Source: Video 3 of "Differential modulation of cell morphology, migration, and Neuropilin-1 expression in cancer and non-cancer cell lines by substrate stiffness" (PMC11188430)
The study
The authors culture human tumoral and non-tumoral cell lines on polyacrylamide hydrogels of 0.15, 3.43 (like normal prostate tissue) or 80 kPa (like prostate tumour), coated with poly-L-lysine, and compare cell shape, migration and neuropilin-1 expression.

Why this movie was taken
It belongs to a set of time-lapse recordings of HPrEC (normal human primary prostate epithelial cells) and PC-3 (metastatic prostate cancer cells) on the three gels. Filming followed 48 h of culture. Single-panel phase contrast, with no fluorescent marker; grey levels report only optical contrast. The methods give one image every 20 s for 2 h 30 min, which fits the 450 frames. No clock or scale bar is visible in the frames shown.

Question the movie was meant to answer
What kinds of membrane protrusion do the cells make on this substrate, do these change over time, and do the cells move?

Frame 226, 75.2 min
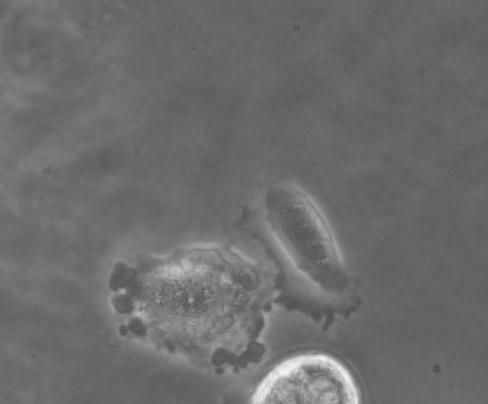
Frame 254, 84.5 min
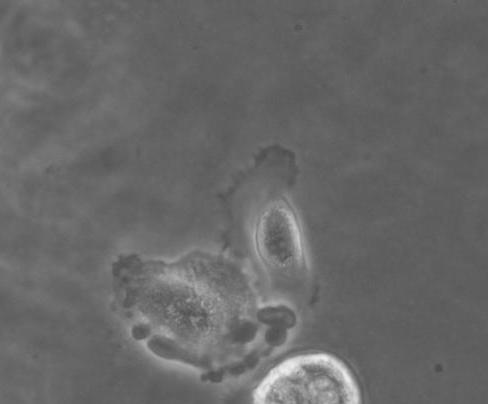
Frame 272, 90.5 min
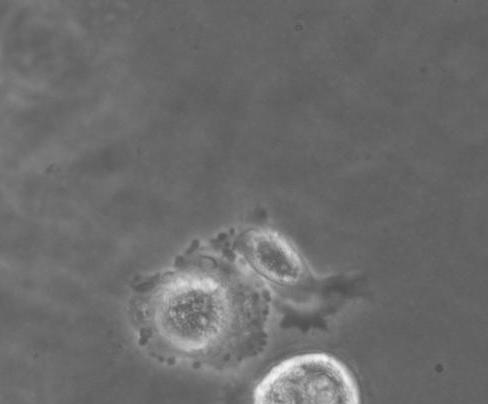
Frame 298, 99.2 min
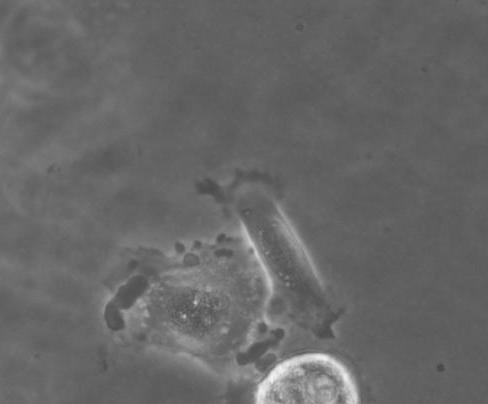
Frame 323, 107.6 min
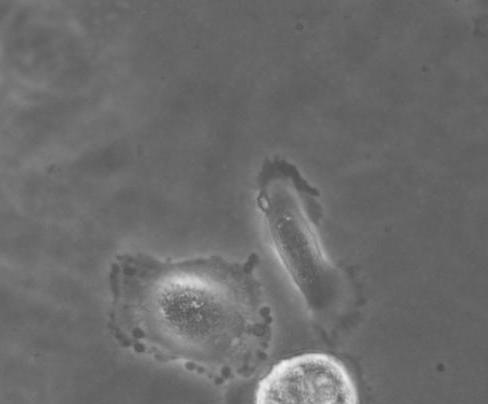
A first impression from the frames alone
Central cell repeats an ordered contraction-spreading cycle about every 14-17 min. Seen: domed states come near 90, 105, 120 and 137 min, after a weaker contraction near 77 min. The order is usually large lobes, then small beads with a rising phase-bright dome, then a thin sheet, then beads and lobes again. Known: Rho-myosin feedback can pulse in adherent cells on a scale of minutes. Inference: a slow whole-cell oscillator may alternate Rho-driven contraction with Rac-driven spreading. The count is small, comes from one cell, and contractions before 77 min are irregular.

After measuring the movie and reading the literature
One prostate cell repeatedly domes, spreads and blebs
One normal prostate cell on a stiff gel pulled itself into a dome and flattened again four times, about 15 minutes apart, but three other cells showed no such regular timing, so it cannot be called a clock.

A normal prostate cell (HPrEC) on the 80 kPa gel (the supplement names SV3 as such) was said to repeat an ordered contraction-spreading cycle every 14-17 minutes. The tests that matter most for a clock came out mixed or negative. There is no spectral peak beyond a random AR(1) model (P about 0.5), footprint alone has no 15-minute rhythm, and interval regularity over the full trace is ordinary (P 0.15). Even spacing is found in 1 of 4 HPrEC cells measured.

The shape changes are real. Body brightness, which rises as the cell thickens, peaks at 90, 105, 120 and 136 min, and the half of the footprint facing away from the neighbours shrinks within about a minute (r = -0.73). It falls 43% at 120 min and 37% at 136 min; the 105 min event is weak. Lobes were measured before two of four domes, and seen by eye before the other two on the unmeasured side. A thin sheet follows three of four. Measured bead area falls with doming, against the proposed bead phase, although that detector is imperfect. The order is usual at best.

Lamp, focus and drift explain little: the neighbour, round cell, debris speck and background correlate only weakly with the domes (at most 0.32).

In favour of timing, the three intervals are 15.3, 15.0 and 16.3 min, and autocorrelation over the full trace beats the null (P 0.004). Once any run of four peaks is allowed, P is 0.04-0.09. Before 75 min the intervals are irregular and brightness does not predict footprint. The neighbour and two cells on 3.43 kPa are irregular, with imperfect tracking.

My reading is an irregular alternation between contracted and spread states with a short even run (0.65); a true slow oscillator in this cell remains possible (0.2), as does pulling by the neighbour (0.1). Myosin-driven contraction fits established knowledge, but phase contrast reports neither Rho nor Rac: the proposed switch is untested. Cell stress may contribute; a refractile droplet becomes prominent late.

The paper states that HPrEC cells alternate blebs and lamellipodia, and Fig. 3A shows this cell. I did not view Figures 4 and 5. Other published dynamics are local Rho pulses (PMC7710677), minute-scale Rho bursts within a 45 min movement cycle (PMC7380942) and competing lamellipodia (PMC5436877); surface stored during rounding (PMC4807848) offers a plain reason for beads. What is left as new is the timing and order in one cell. Filming many cells for longer, with myosin or ROCK inhibition, would decide it.

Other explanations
1) A true noisy oscillator of about 15 min that sets in after about 75 min in this cell: 0.2. For: autocorrelation, CV 0.04-0.06, deepening amplitude. Against: four events, post-hoc window, no spectral excess, no area rhythm, absent in 3 of 3 other cells. Rho-Rac alternation as its driver: untested; needs biosensors or ROCK/myosin inhibition, which cannot be done on this movie.
2) Mechanical forcing by the neighbour or round cell: 0.1. For: contact through much of the window. Against: neighbour brightness correlation 0.09 at zero lag, at most 0.32 at -4.7 min; irregular neighbour peaks. Brightness is a poor measure of pulling, so not excluded.
3) Focus, illumination or tracking artefact: 0.03. Against: checks show clear shape change; controls only weakly correlated.
4) Stress or injury as sole cause: 0.02. A refractile droplet is prominent from about 115-125 min and the round neighbour looks unhealthy; no phototoxicity control, so it may contribute.

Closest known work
Nearest: the source paper PMC11188430 (opened, passages): same cell, qualitative bleb/lamellipodium alternation; left as new: order, amplitude and the 15 min spacing of one cell.
PMC7380942 (opened, passages): MDA-MB-231; RhoA/Rac1 oscillations drive protrusion-retraction, about one RhoA burst per minute at the leading edge, movement cycle about 45 min; not 15 min whole-cell doming.
PMC7710677 (opened, passages): Rho/GEF-H1/myosin feedback, local contraction pulses in U2OS; not whole-cell bleb/sheet alternation.
PMC5436877 (opened, passages): melanoma lamellipodia random, oscillatory or persistent; oscillation is two lamellipodia out of phase.
PMC4807848 (opened, passages): bleb-like protrusions store excess surface when cells round; cells were chemically detached; cites shape oscillations in non-adhering fibroblasts.
PMC4773234 (opened, passages): blebs and lamellipodia at one leading edge; no cycle reported in passages read.
PMC11378911 (abstract opening only): excitable Rho, retraction, delayed myosin.
PMC1366569: tried, not available.

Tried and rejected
Whole-cell watershed area merged with neighbours; replaced by a left-sector footprint, which misses the right side. A dark threshold missed most early blebs; black top-hat replaced it but also picks up sheet edge and perinuclear texture, so bead counts are weak. First Video2 anchors drifted off the cells; texture tracking is better but loose on the right cell. Early brightness peaks are not contraction events: footprint does not follow. A fixed-order cycle was rejected: no clean sheet after the 90 min dome, and measured beads fall rather than rise at domes.

